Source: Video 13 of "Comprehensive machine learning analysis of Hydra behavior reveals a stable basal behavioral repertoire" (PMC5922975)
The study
The authors film Hydra (Hydra vulgaris, AEP strain), extract motion and shape features from 5 s windows of video, and use machine learning to sort the windows into behaviours, either with human labels or without them.

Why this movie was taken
It illustrates the unsupervised part. One polyp was imaged for 3 days and nights in a 12 h light/12 h dark cycle, between coverslips 100 µm apart, so that its movement was almost two-dimensional. The 5 s windows were placed on a two-dimensional map (t-SNE) according to their features, and the map was cut into regions. The movie is a grid of 42 clips (7 columns by 6 rows), all from one region, played together; they are different time windows, apparently of the same polyp. Greyscale, animal bright on a dark background; no marker is described. The printed clock runs from 0.0 to 4.8 s over 25 frames, about 0.2 s apart. No scale bar. The black areas at some panel edges are not explained.

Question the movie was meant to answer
What is the animal doing in the clips grouped in this region, do the clips share one kind of behaviour, and how much, if at all, do body and tentacles move or change shape within 5 s?

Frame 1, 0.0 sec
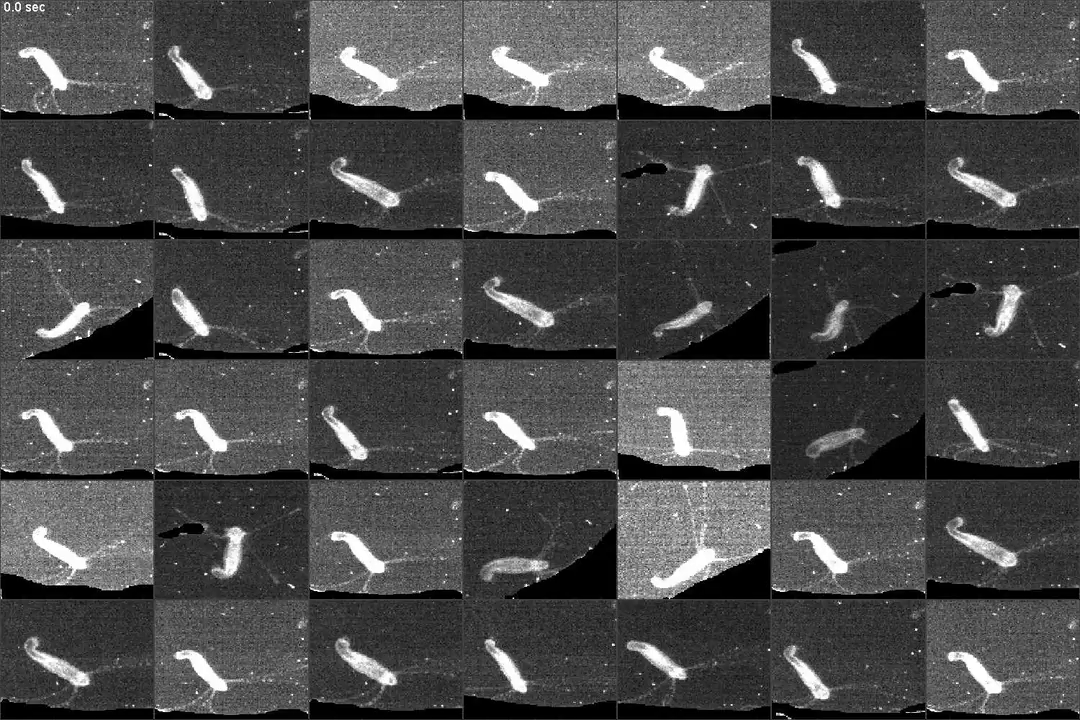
Each clip shows a Hydra polyp, a two-layered tube around a water-filled gut, with an adhesive foot at one end and a mouth ringed by tentacles at the other. From other work, ectodermal muscle processes run lengthwise and shorten the body, while endodermal ones run around it and narrow and lengthen it against the enclosed fluid. Separate nerve-net circuits drive fast contraction bursts and slower elongation or bending. The movie probes whether windows grouped by software share one behaviour, and whether the muscles visibly act within 5 s.

At the start, the polyp holds much the same posture in nearly all clips. Its column is moderately extended, neither balled up as after a contraction burst nor drawn into a thin thread. The end without tentacles, probably peduncle and foot, bends into a hook in many clips. From the opposite, oral end, tentacles reach out as long, thin strands, so they are relaxed rather than contracted. Body orientation varies between clips, so the likeness lies in shape rather than heading. Brightness differences cannot be read as muscle or nerve activity, since no reporter is described.

This suggests rest or slow elongation, but one frame cannot separate a held posture from a movement in progress.

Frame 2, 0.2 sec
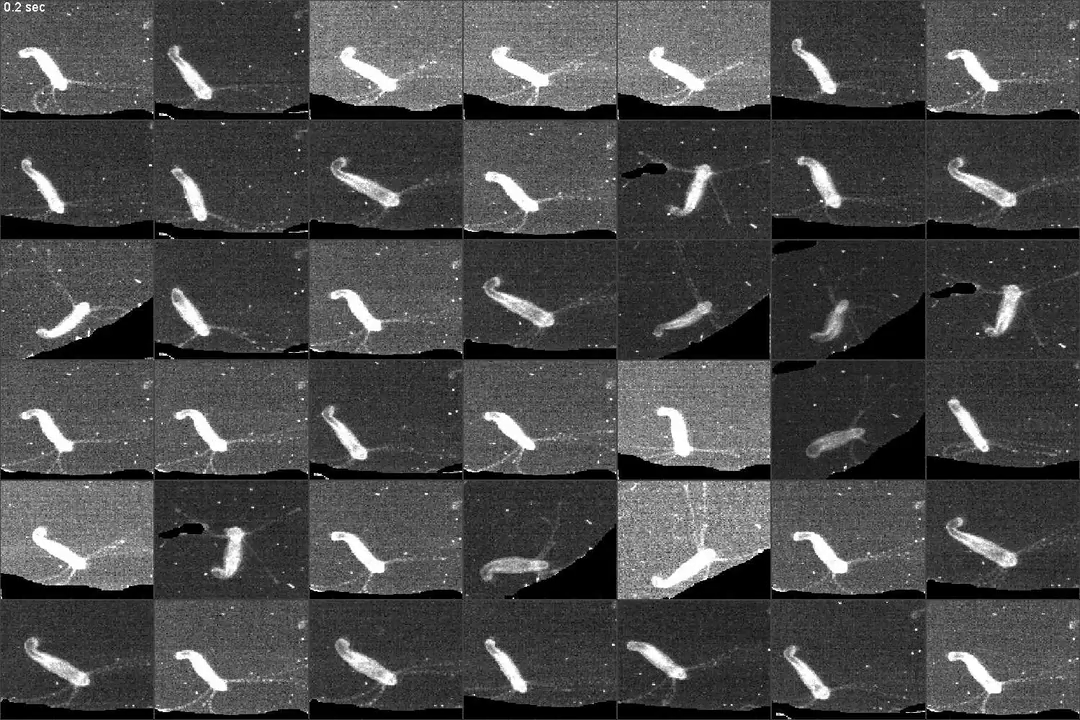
The polyp holds its posture in every clip: over this 0.2 s the column keeps its length and width, the hooked end stays bent to the same degree, and the tentacles stay extended from the oral end. The faint differences along the tentacles are no larger than the camera noise.

This argues against a vigorous shortening being under way in any clip, because strong, synchronous pulling by the ectodermal muscle processes should already begin to shorten and widen the column. It does not exclude slow elongation or bending, which in other work on Hydra takes many seconds to minutes and would be invisible over so short a step. The steady hook is probably held by low muscle tone on one side, or by the tissue's passive stiffness and foot attachment; the frames cannot tell these apart.

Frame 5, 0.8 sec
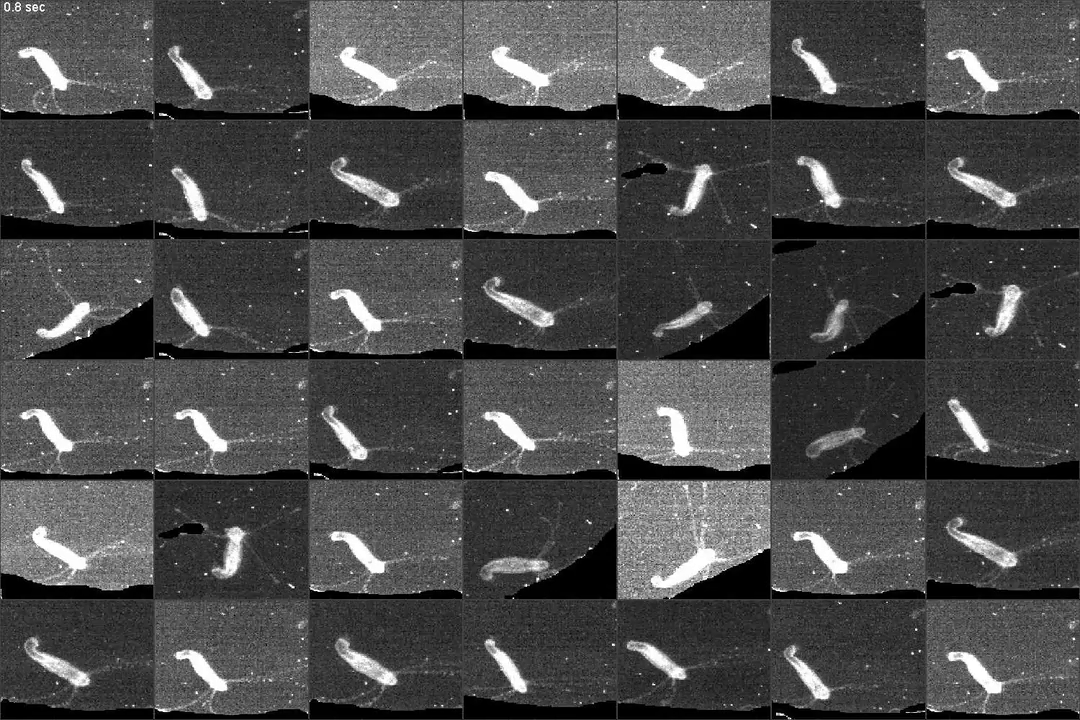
The polyp shows no fast movement in any clip through 0.8 s, and in nearly all of them the column keeps its length, width and hooked end. In three clips, though, the column outline has begun to differ very slightly from the start, by about 1% of body length or less. That is close to the limit of what can be resolved, so it is only a hint that slow elongation is under way there.

The longer interval strengthens the case against a contraction. In other clips from the same study, contracting columns typically shorten by about a seventh within one second, so a pulse starting near the beginning of these windows should already be visible. The tentacles, whose own longitudinal muscle processes can twitch quickly, also show no fast pull.

Several clips share almost the same posture and heading, so some may be separate windows from one long quiet bout. If so, the polyp holds this shape for longer than 5 s, probably with little muscle activity, but the clips give no recording times to confirm this.

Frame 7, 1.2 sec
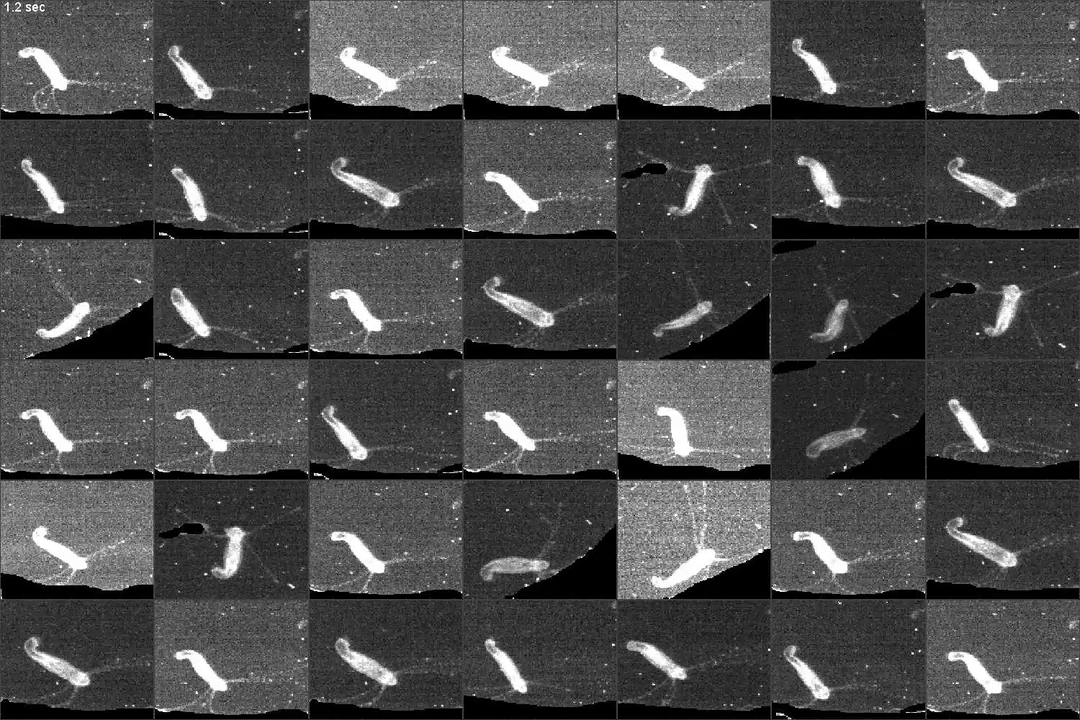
The polyp is now slowly lengthening in a few clips, while it stays still in most. By 1.2 s the column has gained roughly 1 to 2% in four clips, two of them dim and two bright, and its outline there differs from the start by more than in any still clip. This is far slower than a contraction and in the opposite direction. It could come from gentle squeezing by the circular, endodermal muscle processes, or from passive recoil as the lengthwise ones relax; the movie reports neither muscle directly.

In the other clips neither muscle layer produces a shape change large enough to see. The simplest reading there is a quiet, partly extended polyp at low muscle tone, with gut fluid and the elastic mesoglea between the layers probably helping to hold its shape.

The bent end is strongly hooked in some clips, gently curved in others and nearly straight in a few, and headings differ too. The group therefore probably contains several periods, between which the polyp reshaped or turned, rather than a single bout.

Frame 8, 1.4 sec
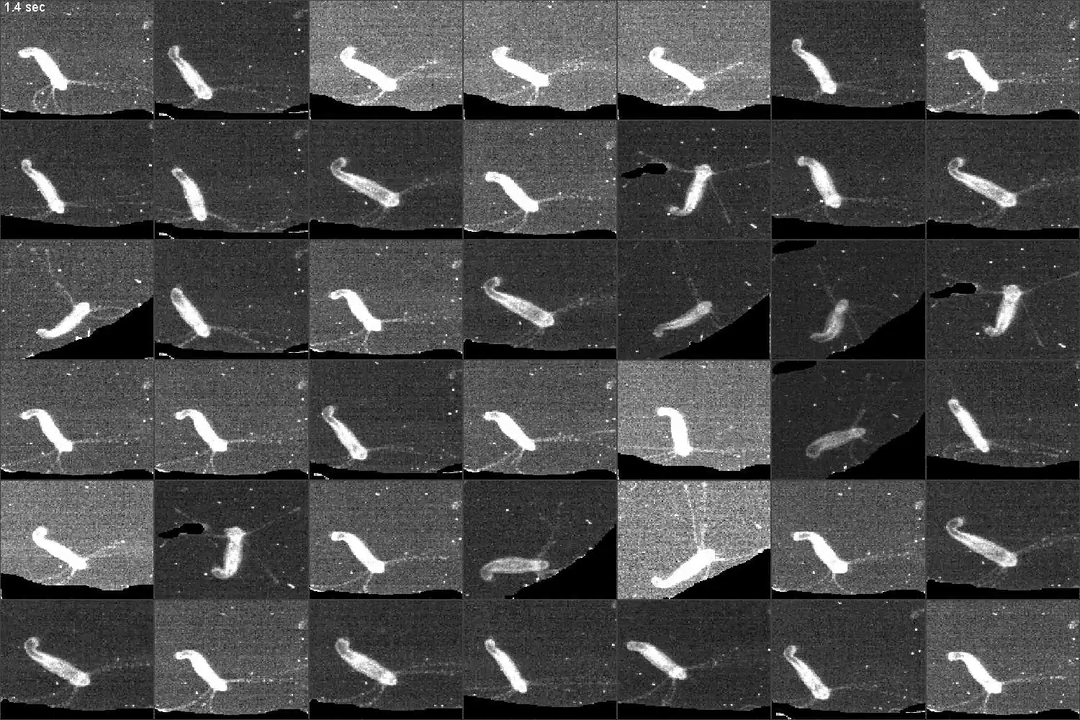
The polyp keeps lengthening slowly in the same four clips through 1.4 s and remains still in most others. In the lengthening clips the column grows longer without any sudden step, so this is a smooth creep rather than a pulse. In one clip a few thin tentacles beside the oral end become easier to see, but the column and the brighter tentacles there have not shifted. That is probably faint strands rising above the noise rather than tentacles extending, which would be very fast for a 0.2 s step.

Together the 42 clips now cover close to a minute of behaviour without one visible contraction pulse or tentacle twitch. Because the software chose these windows for their similarity, this says that the group excludes contractions, not how often the polyp contracts. It also shows that the group admits both a held posture and gentle elongation, which over 5 s look nearly alike.

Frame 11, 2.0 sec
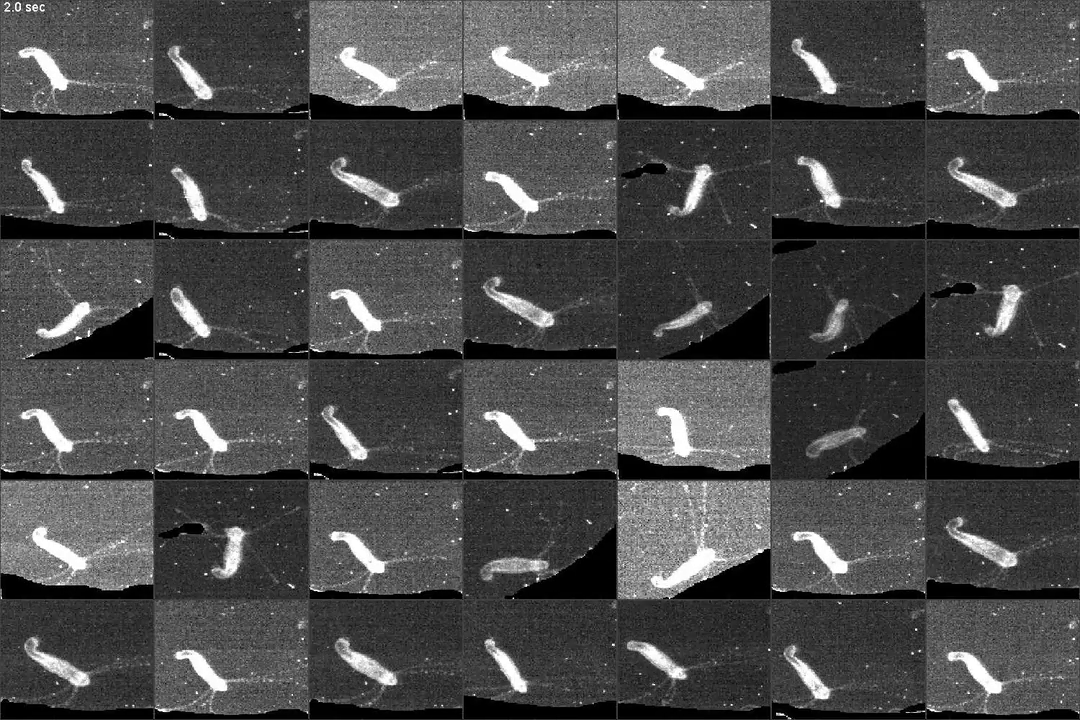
The polyp has lengthened by roughly 1 to 4% in the four elongating clips by 2.0 s, while the column keeps its length, width and bend in most others. No clip shows the start of a contraction pulse.

Where the column lengthens, the way it moves says something about its hold. In the two dim elongating clips the oral end advances while the foot end moves much less, as expected if the adhesive foot anchors the animal and the free end does the travelling. In one bright clip both ends move apart instead, so the foot region there is probably straightening or sliding as well. In the other bright clip the column also turns by a degree or so.

In the still clips the whole animal stays in place. The foot probably helps to anchor it, but the coverslips only 100 µm apart could also hold it by friction, and the frames cannot separate the two. That confinement could also slow elongation and damp swaying, so the polyp may move less here than when hanging freely.

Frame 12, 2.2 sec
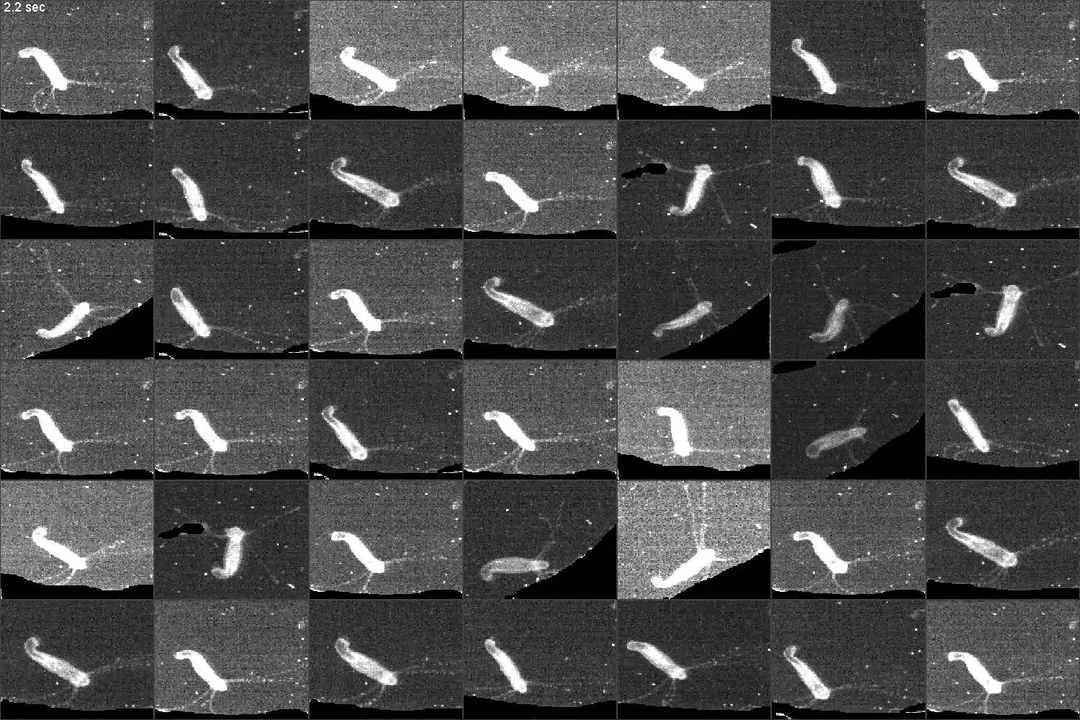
The polyp keeps elongating slowly in the four clips through 2.2 s and does not visibly change in most others. Some faint distal strands look weaker or more broken, but the oral end does not jerk and no strand thickens, so this is probably noise rather than tentacles retracting.

In several dimmer clips the column has brighter edges around a darker middle, especially toward the bent end, which probably reflects the body wall around the fluid-filled gut. In the elongating clips the column narrows as it lengthens, most in the half nearer the foot and hardly at all beside the mouth. The narrowing deepens in the same region instead of travelling along the column, so there is no sign of a moving constriction by the circular muscle processes. It fits either a steady squeeze of the lower column by those processes or slow passive recoil. Peristaltic movements in Hydra can take longer than this, so the frames argue only against a fast one.

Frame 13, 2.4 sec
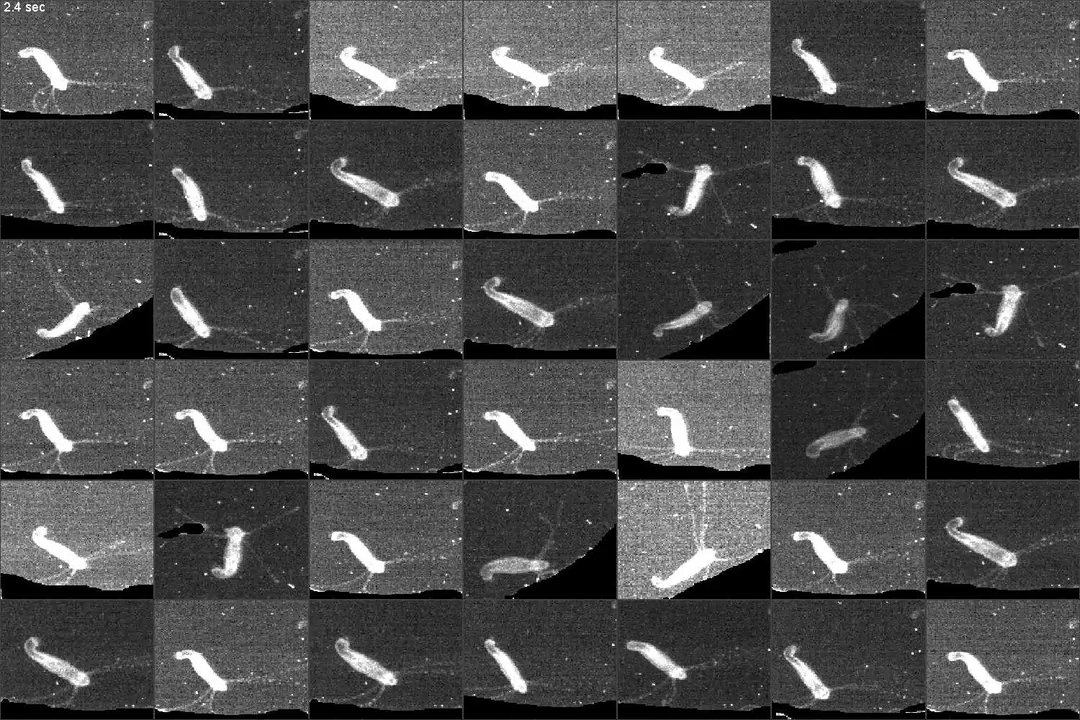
The polyp is about halfway through the windows at 2.4 s, and its slow elongation is now plain in a few clips. Compared with the first second, the column is about 3 to 4% longer in three of them and a little over 1% longer in the fourth, and it is narrower by roughly 3 to 5%. Its outline area changes little, as expected if a tube with a nearly fixed volume of tissue and gut fluid becomes longer and thinner between the coverslips. In most other clips the column and its bent end hold their shape.

The tentacles can also be still when they are not straight. In one clip a long tentacle branches away from the oral end beside another that curves at its tip, and both keep their course. The curve is probably held by low tone, tissue stiffness or light contact with the glass.

The shared feature is an extended body without contraction. Whether any clip shows sleep cannot be told: in other work on Hydra, sleep was scored after at least 20 min without movement (PMC11773864), which 5 s windows cannot test.

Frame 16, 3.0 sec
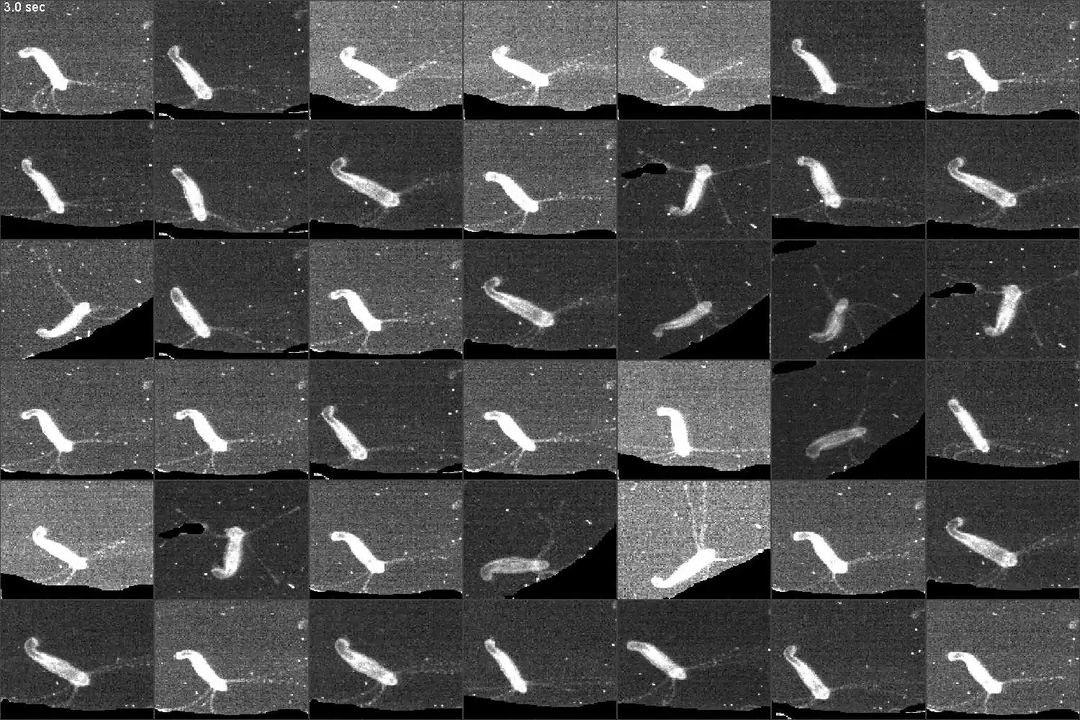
The polyp is still elongating in the same four clips at 3.0 s, now by roughly 2 to 5% since the start, and holds its posture in most others. In the fastest of these clips the gain is a little under 2% of body length per second. Elongation at that speed is easy to miss from one frame to the next, but would add up to a large change within a minute if it continued.

In the dim clip with the long tentacle and its curved neighbour, the distal part of the longer strand becomes hard to follow while the curved one stands out. The oral end and tentacle bases stay fixed, and the strand fades without a pull toward the mouth. Both strands are present along steady courses once noise is averaged out, so these are two thin, relaxed tentacles and the fading is noise, not retraction.

The still clips limit any slow movement there: a change in column length of more than about 1% over 3 s should show, and none does.

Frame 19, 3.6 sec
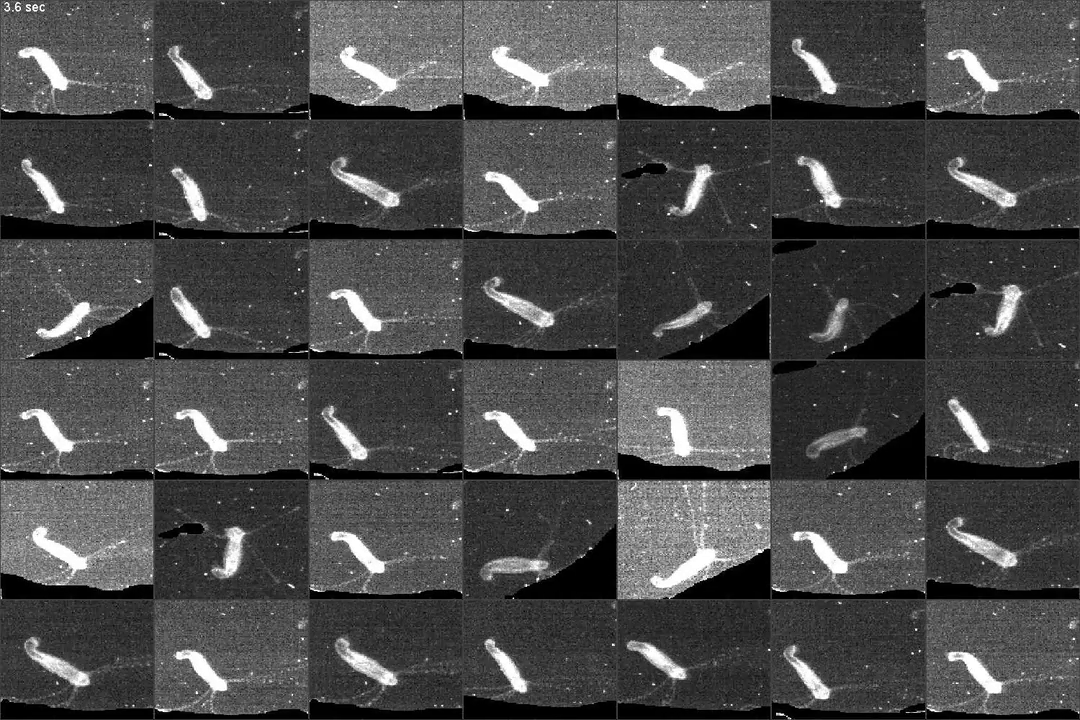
The polyp keeps lengthening in the four elongating clips through 3.6 s, by about 2 to 6% since the start, and keeps its posture in most others. No clip shows shortening of the column, so nothing here suggests that the lengthwise muscle processes are contracting the body.

In the dim clip with the paired tentacles, the longer strand is traceable again along its earlier line, while the curved neighbour has become fainter. A tentacle retracted by its longitudinal muscle processes should shorten and thicken toward the mouth. Strands that fade and return within a fraction of a second with their bases fixed fit thin, relaxed tentacles near the noise level.

On the other side of the same oral end, a short stretch of tentacle beside the edge of the cleared area is starting to change. It had been two thin, spread lines and is now drawing together. This may be the beginning of a real tentacle movement, but it is still small.

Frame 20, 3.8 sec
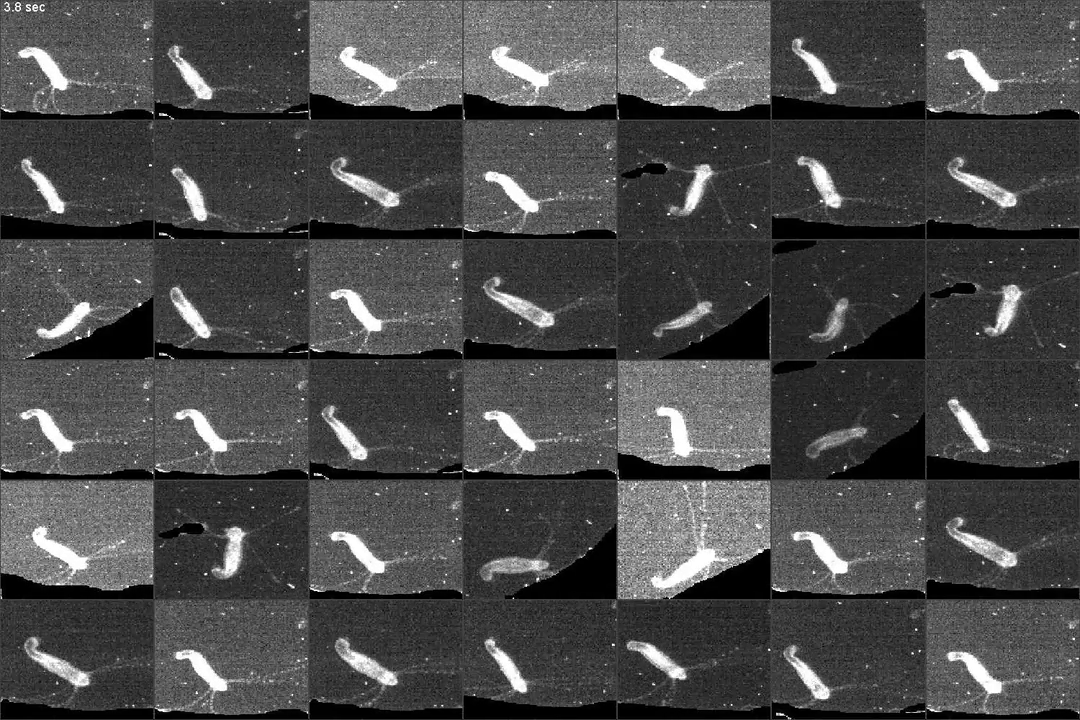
The polyp stays free of contraction in every clip through 3.8 s. The column continues its slow elongation in the four clips and keeps its length, width and bend in most others. The well-resolved long pair rising from the oral end in one bright clip keeps the same lines.

Tentacles do move slowly elsewhere. In one of the dim elongating clips the far end of a tentacle has swung sideways, by several percent of body length, partly carried by the advancing oral end and partly moving on its own. In a clip whose column is still, two tentacle ends have shifted more slowly in the same way while a nearby speck stayed put. These are drifts or weak bends of relaxed tentacles, not twitches.

In the dim clip with the paired tentacles, the curved strand is clearer again and the straighter one has faded, while their shared base stays fixed. Neither shortens or thickens, as expected of two faint, relaxed tentacles near the noise level.

